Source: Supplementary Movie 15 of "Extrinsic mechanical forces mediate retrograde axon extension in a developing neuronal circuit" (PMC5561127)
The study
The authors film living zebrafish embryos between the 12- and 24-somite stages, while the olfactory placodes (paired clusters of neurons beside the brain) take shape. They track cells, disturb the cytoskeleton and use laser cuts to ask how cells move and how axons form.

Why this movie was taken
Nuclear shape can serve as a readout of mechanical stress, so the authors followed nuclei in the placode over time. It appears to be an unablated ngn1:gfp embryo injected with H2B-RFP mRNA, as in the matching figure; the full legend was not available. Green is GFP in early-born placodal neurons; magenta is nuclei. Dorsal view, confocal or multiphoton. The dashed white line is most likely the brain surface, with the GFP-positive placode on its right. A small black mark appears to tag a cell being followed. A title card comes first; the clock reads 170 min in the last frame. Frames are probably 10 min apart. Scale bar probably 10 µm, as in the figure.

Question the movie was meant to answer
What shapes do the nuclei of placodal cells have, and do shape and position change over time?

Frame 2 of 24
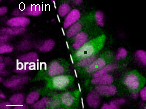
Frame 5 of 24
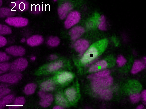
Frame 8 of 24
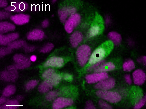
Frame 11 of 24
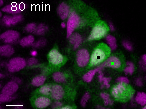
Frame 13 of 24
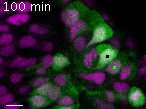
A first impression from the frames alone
The nucleus first catches up with a slow lateral front; only later does the whole neuron translocate. Seen: at 0 min the nucleus sits at the medial end of the soma, behind a long tapered lateral cytoplasm. By 80–100 min the soma is short and the nucleus almost fills it. By eye, with a 10 µm scale bar, the distance from nucleus centre to lateral tip falls from about 16 µm at 0 min to about 12 at 50 min and 7–10 at 80–100 min. The lateral tip gains only a few µm by 80 min while the nucleus gains about 8. After 80 min, front and nucleus advance together. Inference: nuclear tracks may mix two processes, an early translocation of the nucleus into a pre-existing lateral process and a later displacement of the whole cell. These could have different force sources. A mark on the nucleus alone would count both as lateral movement.

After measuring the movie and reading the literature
Nucleus catches up with the neuron's outer end
In three young fish nose neurons from two movies' worth of views (two cells in one embryo, one in another movie), the nucleus came closer to the cell's outer end as the cell left the brain, so a nuclear track overstates how far that outer end moved; the cause is untested.

First, what could not be tested. Only single optical sections exist for these cells, no force was measured, and no perturbed movie that I opened shows nucleus and outline together. Cause and mechanism are untested.

The tagged neuron starts as a long soma leaning on the brain, nucleus at the medial end and a wedge of cytoplasm pointing laterally. It ends compact, with a central nucleus. The distance from nucleus to lateral tip falls from 12.2 µm at 0 min to 7.4 at 80 and 5.5 at 100, then varies between 5.4 and 8.1 (rescaled by). To 80 min the nucleus moves at 4.4±0.9 and the tip at 1.1±0.8 µm/h; later both move at about 4-5. So the gap closure is real, though the reader's starting distance and nuclear gain were too large.

Several measurements count against two clean phases. A steady tip fits nearly as well as a slow-then-fast one, the nucleus moves in steps, and the gap re-opens to 8.1 µm at 140 min. The medial edge of the soma advances with the nucleus, and the soma shortens from about 19 to 12 µm. That resembles rounding, although the medial edge is a contour hugging the nucleus.

Tilt was tested with Movie 3, which shows the same embryo, often in another section. From 50 min the tip agrees within about 0.5 µm; at 40 min tip and gap differ by about 1.5-2 µm. The first 30 min, with the largest gap, cannot be checked.

Gap closure was found in 3 of 3 neurons measured. In Movie 16 it goes from 8-10 to about 4 µm, but not before 60 min, and then while tip and nucleus both advance. In Movie 3 a second neuron of the same embryo goes from about 10 to 5.6 µm, weakly, since its edge jumps as the gap falls. Its nucleus had first moved medially by about 5 µm. The strict sequence appears in 1 of 3.

The best account is soma shortening and rounding as the cell leaves the brain, in keeping with the nuclear rounding of Fig. 8c. Active nuclear translocation remains a less supported rival. The practical point holds in these cells: a nuclear track overstates displacement of the outer end, by 37-64% of nuclear travel in Movie 15 depending on end point, and about a third in Movie 16.

Fig. 8a already shows this cell shortening. I found no measurement of it in the text, Figs 2 and 8, legends and review passages read; other figures and supplementary pages stayed unopened when calls ran out. A nucleus closing on a front already ahead is standard in neuronal migration.

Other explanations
1. Active nucleokinesis into a pre-existing lateral process, then a second process moving the cell (the reader's reading). For: stepwise nucleus; in Movie 3 (1 cell) nucleus went medially about 5 µm from -50 to 10 min, then laterally, edge within about 43-48 µm. Against: rear moves with nucleus; 0 of 2 other cells show a stalled front then joint advance; the Movie 3 edge borders other GFP cells and its plane is re-chosen. The paper's lack of myosin II in somata in lateral movement and lateral movement of colcemid-treated round cells argue against a simple version but do not test this nuclear step. About 20%.
2. Tilt or re-chosen section exaggerates the early gap. For: one section per time point; 0-30 min uncheckable; at 40 min the second section gives a 2 µm smaller gap. Against: closure from 50 to 100 min is seen where the second section agrees. About 10% as main cause.
3. Shove by neighbours: the 80-100 min nuclear jump coincides with dividing neighbours. One event, no test. About 5% as sole cause.
4. Segmentation, bleaching, drift: unlikely; thresholds are relative to local intensity and the gap is translation-free.

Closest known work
Nearest: PMC5561127 (opened; source paper). Same cell, same movie, nuclear rounding at lateral departure, soma moving from a fixed axon tip. Left as new: only the nucleus-to-front distance and its share of the nuclear track, in 3 cells.
PMC7490296 (opened at passages; review): saltatory migration as leading-process extension then nuclear/somal translocation, with internal forces and pushes from neighbours. Same: nucleus closes on a front already ahead. Differs: crawling neurons, not neurons thought to be displaced passively with the axon anchored behind.
PMC11666240 (opened at passages; sly mutants): nuclear tracking of lateral movement; passages read do not separate nucleus from front.
PMC11790904, PMC2440755 (not opened, abstracts only): somal translocation after leading-process extension; intermittent nucleokinesis within the plasma membrane.

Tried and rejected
Mark detection failed on frame 2 (overlay text); frame 3, the same time point, was used. Frame 20 dropped (mask merged); at threshold 0.4 frame 18 rear/length are also merged. Movie 3 at 30 min merged, discarded. The lateral GFP blob in Movie 3 at 190-280 min was considered as the tagged cell's tilted tip; it had its own nucleus earlier and is separate from the tagged cell at 280 min, rejected. Movie 16 first time point (gap 5.9 µm) is under-segmented and left out of fits; including it would weaken the closure there. Nuclear aspect ratio and Movie 15 nuclear area were too noisy for a claim.

